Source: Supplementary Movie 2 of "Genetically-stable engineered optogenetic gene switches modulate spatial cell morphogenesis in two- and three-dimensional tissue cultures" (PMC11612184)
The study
The authors integrate light-responsive gene switches into the genomes of mammalian cell lines and use patterned light to control gene expression in 2D and 3D cultures. Here, a CHO-K1 clone carries a blue-light switch driving MLKL-N, an effector of necroptosis (lytic cell death). The switch binds its promoter through the E protein, whose DNA binding is inhibited by erythromycin.

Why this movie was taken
It is the erythromycin (2 µg/mL) control for a companion movie made without the drug. Adherent 2D culture, 4x objective, imaged every 1 h; printed clock 1 h to 34 h. Left: overlay of EGFP (constitutive, green), mCherry (appears to report switch expression; the text does not spell this out) and SYTOX Blue (nuclei of dead cells). Right: same field, brightfield with the projected blue-light pattern overlaid: four rectangles of different intensity (top), letters "hhu" added at 10 h intervals (centre), an intensity gradient (bottom). Scale bar 100 µm.

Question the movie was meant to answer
With erythromycin present, what happens to reporter signals and cells inside and outside the illuminated areas over time?

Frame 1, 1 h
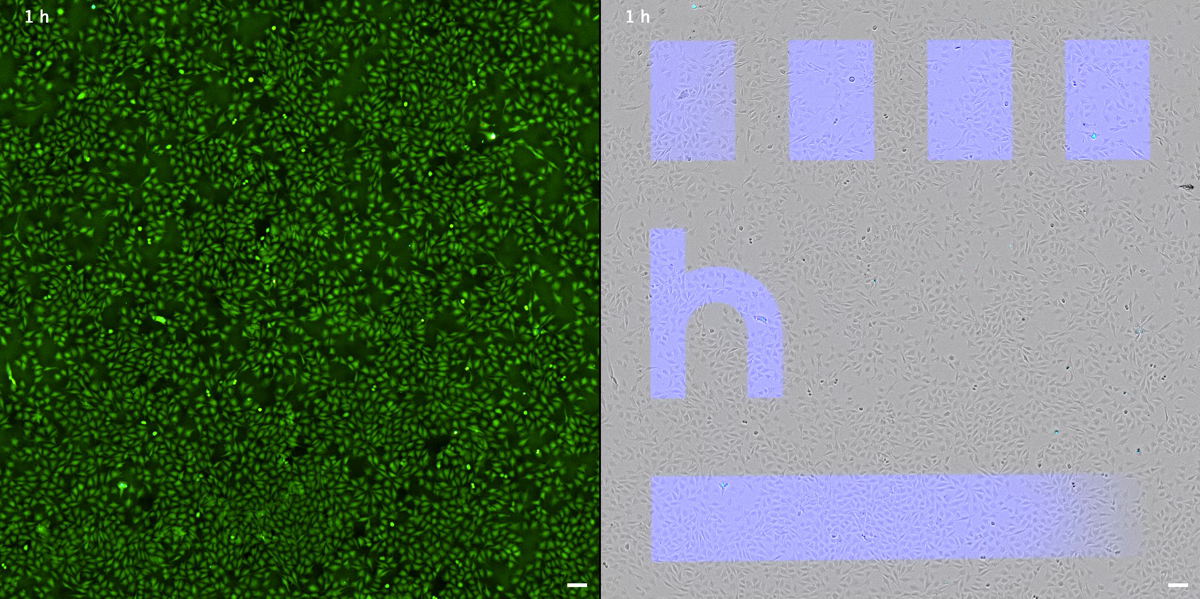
These CHO-K1 cells carry a light-controlled death program that erythromycin should disconnect from its gene. Normally the E protein holds the switch on its promoter, and blue light probably brings a transcriptional activator to it, so that lit cells make MLKL-N. In other work, this fragment of the necroptosis effector MLKL assembles at the plasma membrane and breaches it; SYTOX Blue, which intact cells exclude, could then reach the DNA. Erythromycin stops E from binding DNA, so light may still act on the switch proteins but should have no promoter to act through. The experiment asks whether illuminated cells then stay silent and alive, separating switch-driven killing from light damage.

At 1 h the culture is healthy and still has room to grow. Spread, spindle-shaped to polygonal cells form a nearly continuous layer with small gaps, and almost all express EGFP, with no drop in the lit regions. Scattered round, refractile cells, some paired, are probably dividing or loosely attached. A few SYTOX-positive cells lie both inside and outside the pattern, suggesting background death. No mCherry is evident, but after 1 h this says little about the drug, because transcription, translation and fluorophore maturation take hours.

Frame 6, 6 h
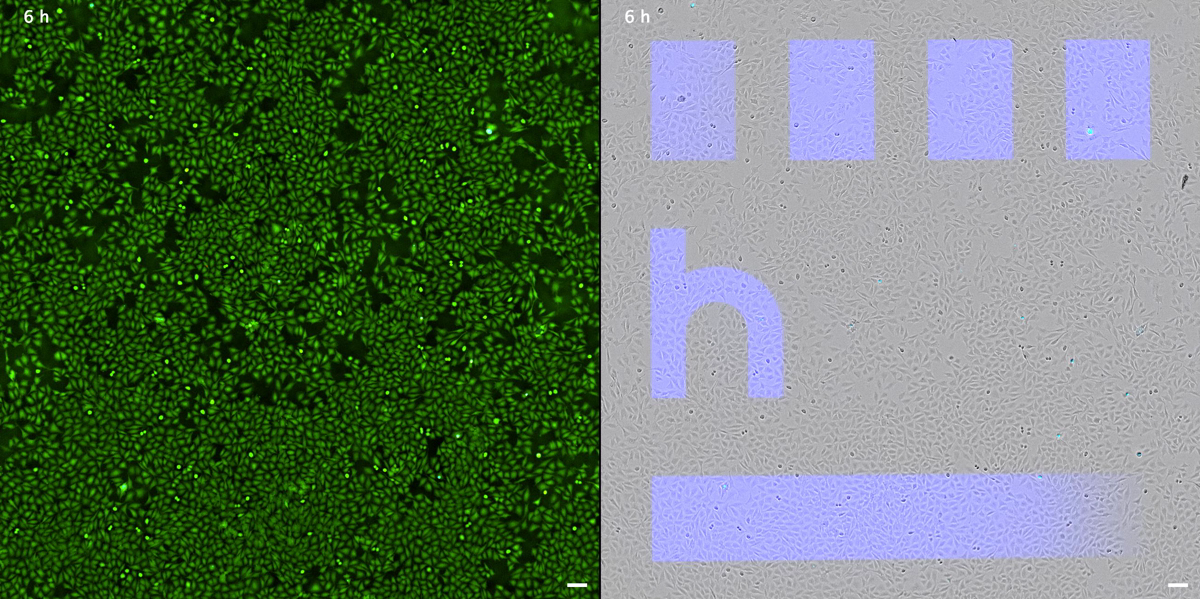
The cells keep dividing and rearranging as an ordinary adherent culture, and five hours of patterned light leave no detectable response. Bright, rounded cells become more frequent from about 3 h and more than double by 4–6 h, many as tight doublets, at similar density inside and outside the pattern. This supports the earlier reading of mitosis: CHO cells round up to divide, and daughters briefly stay paired before respreading. Imaging began recently, so recovery from handling could explain the rise, but that is a guess.

Neighbours also pack into more cohesive groups, leaving more distinct gaps between them. The gaps do not follow the lit shapes and gain no matching SYTOX signal, so migration and cell–cell adhesion explain them better than lysis, although lower background haze sharpens them.

SYTOX-positive cells remain few, with several lying in unlit areas. mCherry is still not evident and EGFP persists under the light. In the drug-free companion movie, mCherry marks the brightest shapes by 3–4 h and fills the first letter by 6 h, when SYTOX-positive cells begin to appear there. Slow reporter accumulation therefore no longer explains the silence here in the brighter shapes, which fits erythromycin keeping E off the promoter.

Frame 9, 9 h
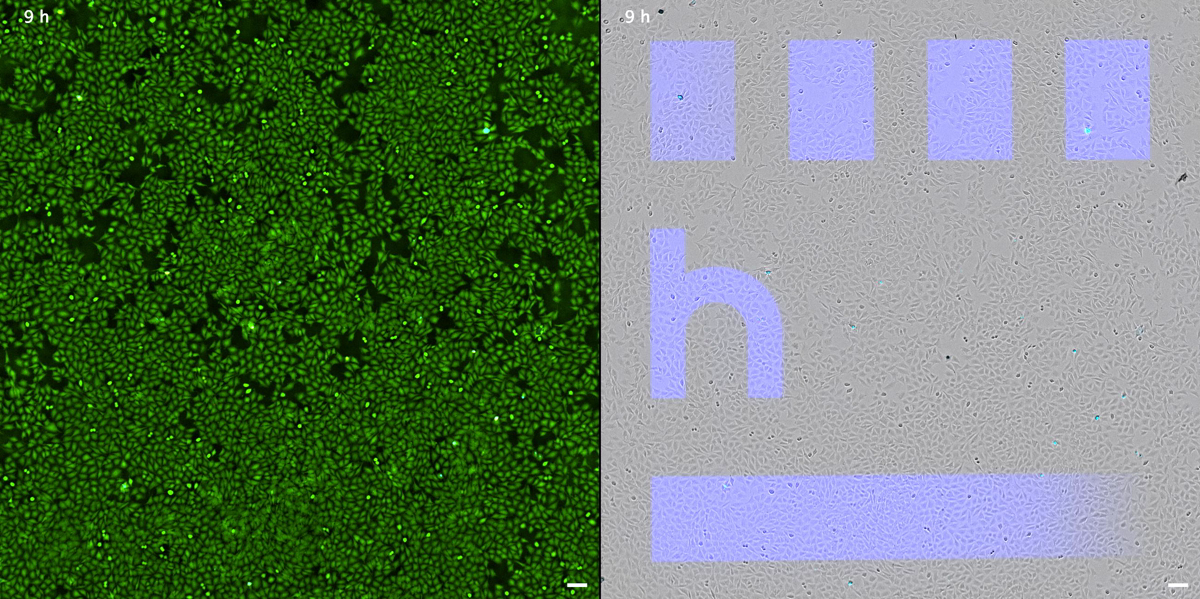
The culture keeps growing, and the layer becomes denser as cells fill several of the gaps noted earlier. Gaps near the gradient bar narrow or close between 6 and 9 h, while some larger ones above it persist. Rounded, EGFP-bright doublets appear in different places each hour and are gone soon after. That turnover fits mitosis, with daughters respreading, better than loosely attached or dying cells. Division and migration into free space probably both contribute.

Death remains sporadic. In the first rectangle, a rounded body that excluded SYTOX at 6 h is positive by 9 h, so it has probably lost membrane integrity, but its spread neighbours look intact. That rectangle gets the weakest response in the drug-free companion, with almost no death, so the switch is an unlikely cause. The clump in the fourth rectangle was already positive, and other dead cells lie in unlit areas.

The lit regions show no patterned mCherry or loss of EGFP after eight hours. By the same hour in the companion, the first letter and the third and fourth rectangles are full of mCherry-positive, shrunken cells, and many take up SYTOX. If the light doses match, as the shared pattern suggests, they suffice to drive the switch, so continued block of E–promoter binding is the likely reason for silence here.

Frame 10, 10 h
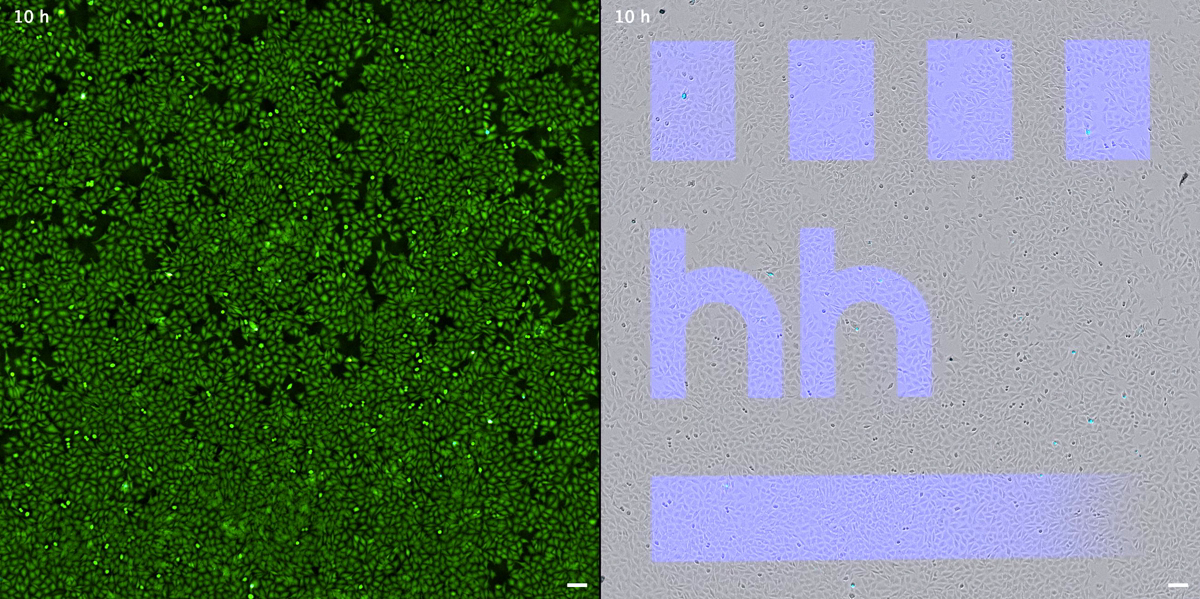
The newly lit cells under the second "h" start a later exposure, and the pattern now sets up a timed comparison. Cells under the first letter have had about nine hours of light, those under the second at most about an hour, and cells between and beside them almost none. All three groups look alike: spread, EGFP-positive and without evident mCherry. For the first letter, that strengthens the case that erythromycin keeps E off the promoter. For the second, it says little yet, because making MLKL-N or the reporter takes longer.

The SYTOX-positive cell within the new letter's arch, and another between its legs, were already positive at 9 h, so this light did not kill them. A faint new signal lies just outside the arch, in unlit cells, consistent with background death.

Rounded doublets again appear at new sites, both inside and outside the light, while their spread neighbours stay attached. Division therefore probably continues, with no sign of acute light toxicity.

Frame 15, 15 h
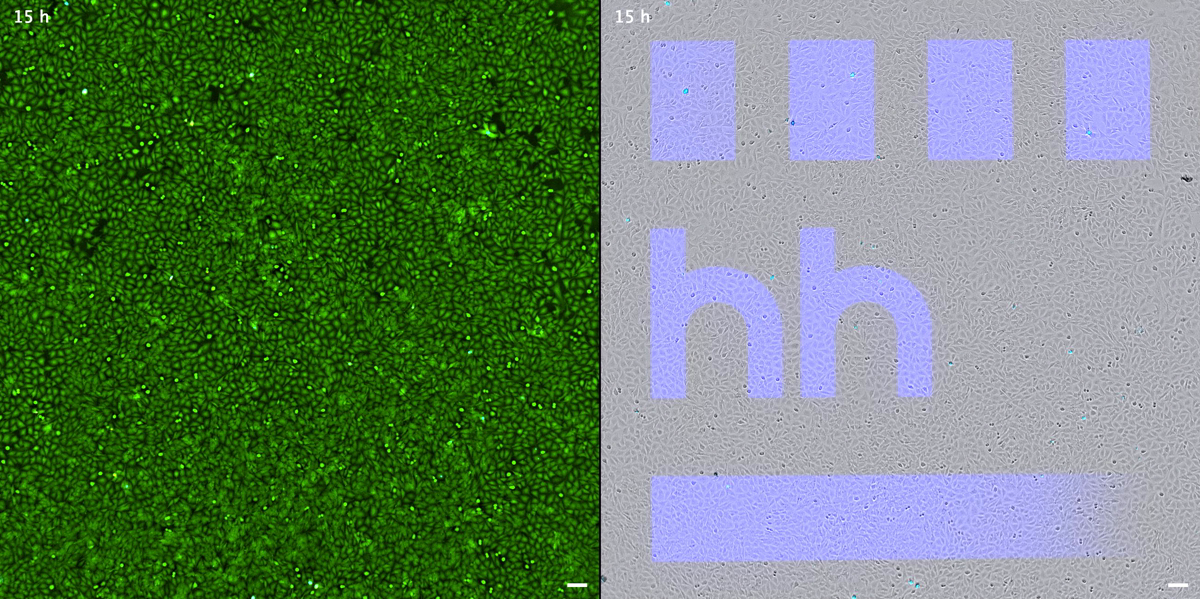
The cells have nearly completed the monolayer, closing most remaining gaps fastest from 10 to 13 h and more slowly afterwards. Gaps shrink inside the second and fourth rectangles as well as in unlit areas, whereas MLKL-N lysis would be expected to open holes where light falls. Cells also look more tightly packed, and rounded, EGFP-bright cells keep appearing across the field, so division probably supplies cells while migration moves them into free space. EGFP brightens by about a quarter from 10 to 15 h, equally in light and dark, as expected of a growing culture. Light therefore causes no obvious block to growth or spreading.

Cells under the first letter have had about 14 hours of light and those under the second about five, yet neither group shows patterned mCherry or EGFP loss. In the drug-free companion, the second letter begins to show mCherry two to three hours after it is lit and is densely positive by 15 h. Five hours should thus be enough, so both letters now favour continued loss of E–promoter binding over slow expression.

The second rectangle gains a faint SYTOX-positive cell around 12 h, but new signals also arise in unlit areas. Death remains sporadic, and most cells keep their membranes intact.

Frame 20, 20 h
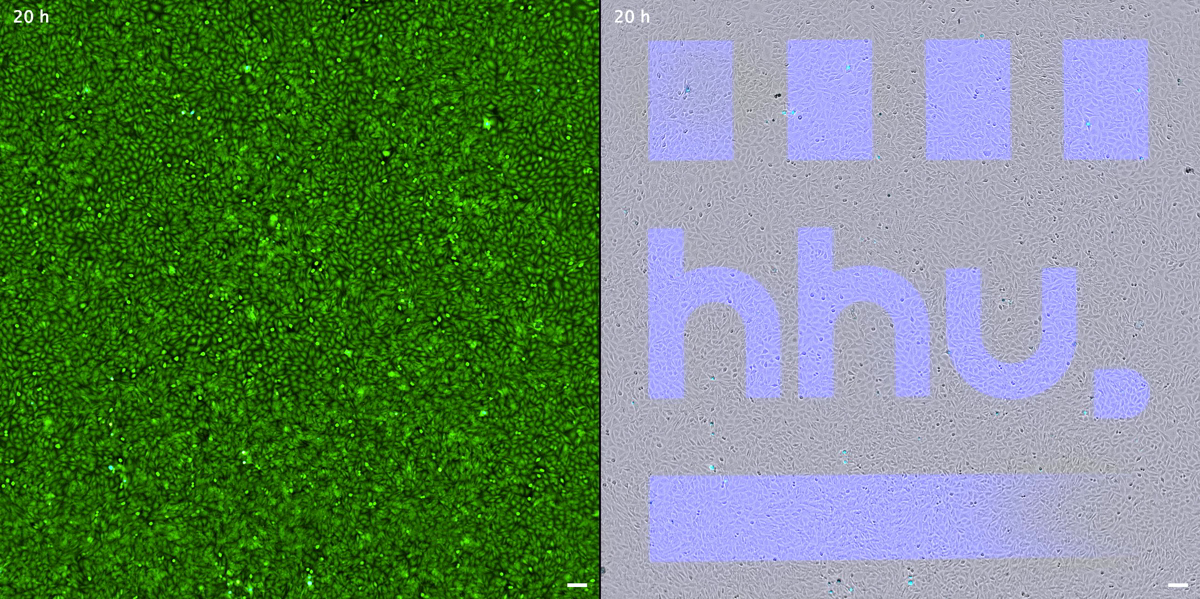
The cells have sealed the layer, and contact inhibition may soon slow their division. The gap at the edge of the first letter's stem and the one in the second rectangle are largely closed by about 17 h, while the larger one in the fourth rectangle fills more slowly, by 19–20 h. Cells therefore keep repopulating illuminated ground, the opposite of what lytic killing should do.

Cells under the first letter have now had about 19 hours of light and those under the second about ten, yet neither shows evident mCherry or patterned EGFP loss. The second letter thus repeats the first result, supporting sustained loss of E–promoter binding. Cells under the new "u." have only just been lit; SYTOX-positive cells at the u's edges were dead beforehand.

Small SYTOX clusters appear from 17 to 20 h above the gradient bar and beside the second rectangle, mostly in unlit or border positions. Crowding or ageing may contribute, but death still does not trace the pattern.

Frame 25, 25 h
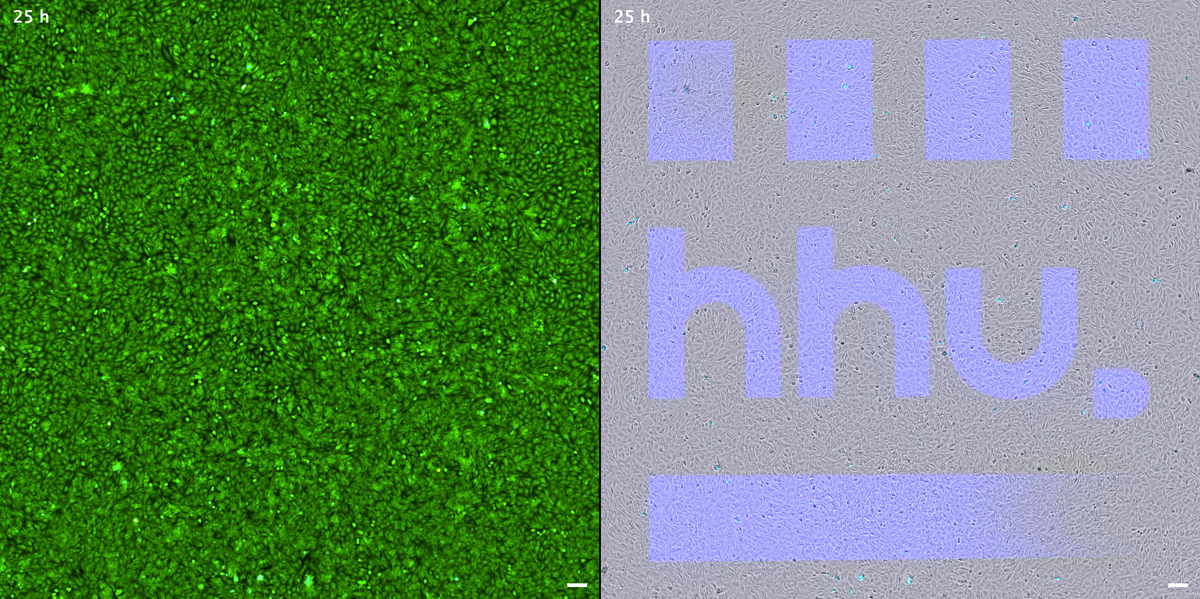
The sealed CHO-K1 layer survives at high density, with crowding and background turnover replacing gap filling. Cells look more tightly packed and many are elongated in locally aligned groups, probably because neighbours constrain their spreading. Bright, rounded cells still appear at about the same frequency as before, so contact inhibition has not stopped division.

Cells have now had about 24, 15 and five hours of light under the successive letters, yet no letter shows coordinated mCherry, EGFP loss or holes. A few isolated cells show extra signal in the mCherry channel for only an hour or two, including rounded ones between the first letter's legs and beside the second letter, in the dark. Rare leaky expression or autofluorescence of dying cells could explain them; a patterned response could not.

Scattered SYTOX-positive cells roughly double between 20 and 25 h, mostly from 22 h. More lie in the dark only because the dark area is larger: their density is about the same in the light, where the second rectangle and the gradient bar gain several. The cluster above the gradient bar meanwhile thins, probably as dead cells detach or drift. Crowding or ageing fits this even spread better than MLKL-N lysis, and it supports continued loss of E–promoter binding.

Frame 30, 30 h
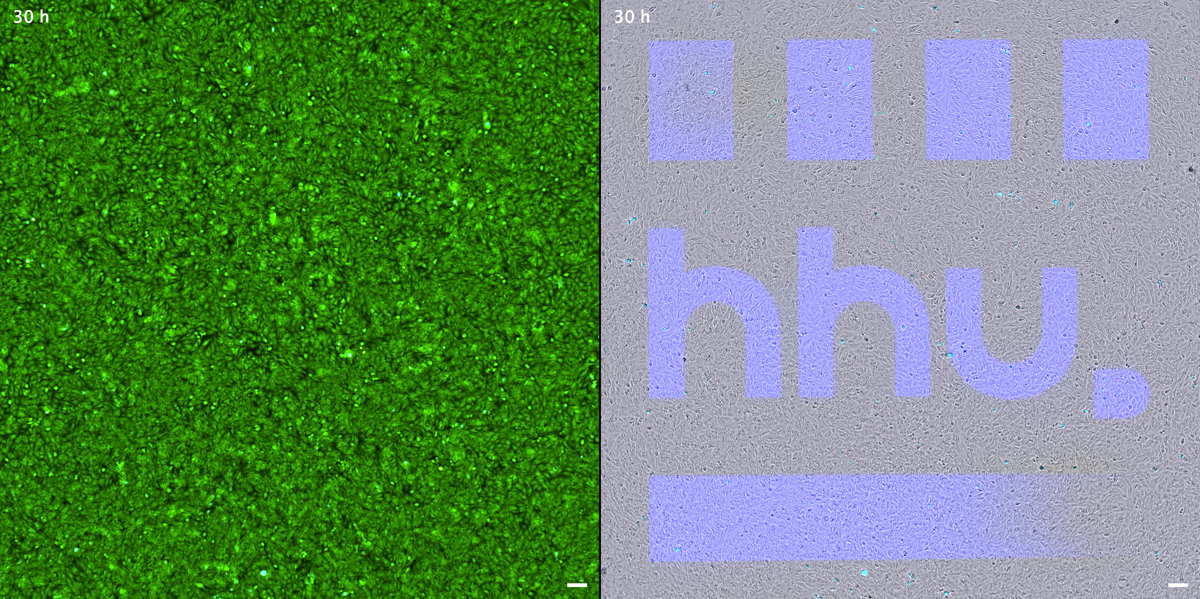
The CHO-K1 cells have become so crowded that their outlines merge into aligned bundles, still with no sign of the death program. Single EGFP-positive outlines blur steadily through these hours while local alignment strengthens a little, probably because cells narrow and partly overlap, although a thicker layer also focuses less sharply. Bright, rounded cells persist, so some division probably continues.

Dark slits lie within two radial arrangements of cells. One, in the lit stem of the second letter, frames an elongated, EGFP-bright cell that has kept its shape since before 25 h, without SYTOX entry. The other, in the dark between that letter's legs, becomes distinct at 29–30 h, after a rounded body beside it turned SYTOX-positive at 26–27 h. Tension or thinning along the local alignment could open both, and death may add to the second; since one is lit and one is dark, light does not explain them.

Cells under “u.” have now had about ten hours of light, a third timed repeat, with the earlier letters at about 29 and 20 h. None shows patterned mCherry or EGFP loss. A SYTOX-positive group persists at the u's edge and a few dead cells appear in the rectangles, while a scattered row below the third and fourth rectangles is unlit. Sporadic death, at similar density in light and dark, still fits best, consistent with blocked E–promoter binding.

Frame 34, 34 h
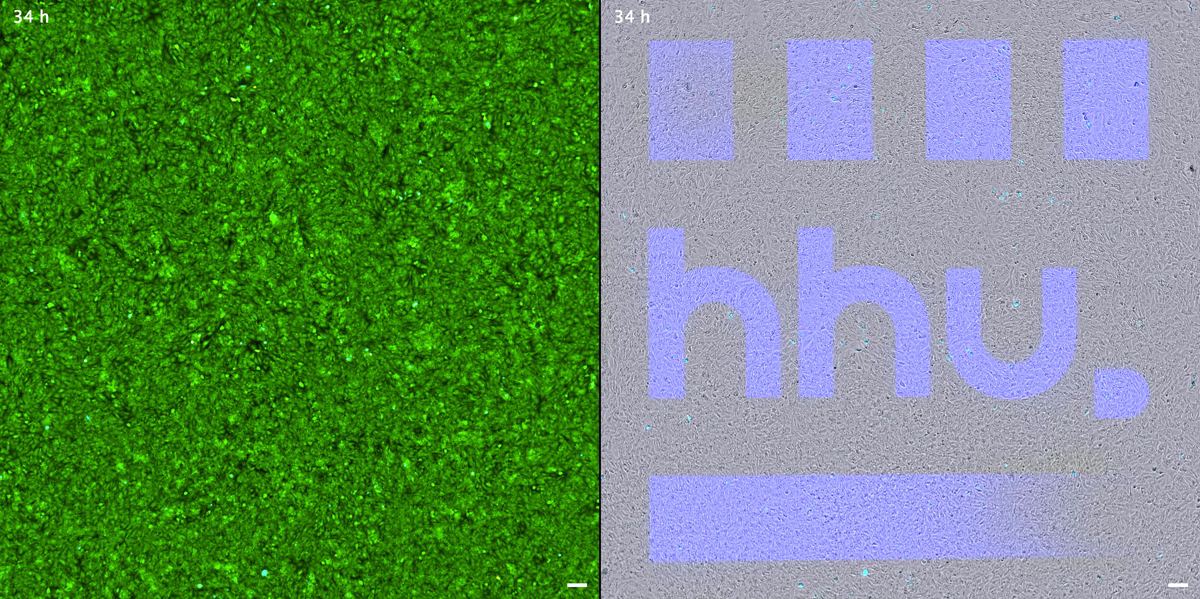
The CHO-K1 layer ends the experiment crowded, alive and still silent in the lit shapes. Cells have had about 33, 24 and 14 hours of light under the successive letters, yet none shows coordinated mCherry, EGFP loss or lysis. In the drug-free companion, every letter, the gradient's bright part and all but the weakest rectangle end full of mCherry- and SYTOX-positive remnants. This contrast fits erythromycin keeping E off the promoter throughout.

Cells converge radially around the dark focus between the second letter's legs, which is more distinct by 33–34 h, and three SYTOX-positive cells now flank it, two of them new since 30 h. Local death or detachment may therefore contribute, alongside tension. This focus lies in the dark, while the similar one in the lit stem shows death only at the letter's edge.

Membrane failure remains scattered. In the u's bowl a SYTOX-positive cell brightens at 31 h and dims by 34 h, and a few more turn positive in its side; between its legs, unlit, a cell that was still nearly SYTOX-negative at 30 h is positive from 31 h onward. By 34 h SYTOX-positive cells may be slightly denser in the light than in the dark, but the excess depends on how faint a signal is counted and is tiny beside the companion. Rare pale cells near the letters may be dying or leaky, but they do not trace the light.

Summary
These CHO-K1 cells carry a light-driven death switch that erythromycin keeps off. The E protein normally anchors the switch to its promoter, and blue light then probably recruits an activator to drive MLKL-N. In other work, the N-terminal domain of MLKL costs cells their membrane integrity (PMC9709077), which would let SYTOX Blue reach the DNA. With E unable to bind DNA, light should have no promoter to act through.

The cells behaved as a growing culture. From about 3 h, more cells rounded into doublets, probably dividing, while neighbours packed together around gaps. They filled most gaps by 15 h and sealed the layer by about 20 h, inside the light as well as outside, and EGFP across the field nearly doubled by 34 h. By 25 h they were crowded and locally aligned, and by 30–34 h they formed partly overlapping bundles. SYTOX-positive cells stayed sparse but rose from about 30 in the field at 20 h to about 80 by 28 h. Neither letters lit from the start nor those added near 10 and 20 h developed patterned mCherry, EGFP loss or lysis.

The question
With erythromycin, illuminated and unilluminated cells behave alike: EGFP persists, no patterned mCherry appears, and SYTOX-positive cells have similar density in light and dark from 10 to 30 h. The 15 h frame shows lit cells closing gaps; the 25 and 34 h frames show intact, crowded layers under every letter, rectangle and gradient, after up to about 33 h of light.

The drug-free companion shows what this pattern can do. There, each letter turns mCherry-positive about two to four hours after it is lit, SYTOX entry follows within hours, and cells shrink to remnants, faster in brighter shapes. The weakest rectangle gains some mCherry but few dead cells, so its silence here is little evidence. Together the movies answer the question clearly for strong responses: erythromycin prevents light-driven expression and death. They answer the mechanism only partly, since neither reports E on DNA. The companion also starts nearly confluent, unlike this culture, and bright EGFP could still mask weak mCherry.

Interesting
Cells align gradually from about 17 h and converge radially on two dark foci at the second letter, one in its lit stem by about 24 h and one in the dark between its legs by 29–30 h. The second has a SYTOX-positive neighbour from 26–27 h, before the focus is distinct, and three by 34 h. These could be alignment defects, which in some cell populations can induce apoptosis and extrusion (PMC8767198), or sites where death came first. The pattern is fairly clear, its cause uncertain. Test: map orientation and traction, and ask whether convergence precedes SYTOX entry.

SYTOX-positive cells increase after confluence in light and dark alike. Crowding, ageing or nutrient depletion could explain this, as could prolonged erythromycin or dye exposure. Confidence is good for the rise, low for cause. Test: vary seeding density, refresh medium, omit erythromycin in the parental line, and add caspase or MLKL inhibitors.

At 34 h the lit shapes hold perhaps 1.3 to 1.8 times the SYTOX-positive density of the dark, including a few late cells in the u, and rare cells briefly show extra mCherry-channel signal. This could be chance, mild phototoxicity or leaky expression; in another CHO line, high doses of blue light slowed growth without a marked drop in viability (PMC11621146). Confidence is low. Test: count deaths against intensity in a switch-free line, and measure mCherry and MLKL-N in single cells.

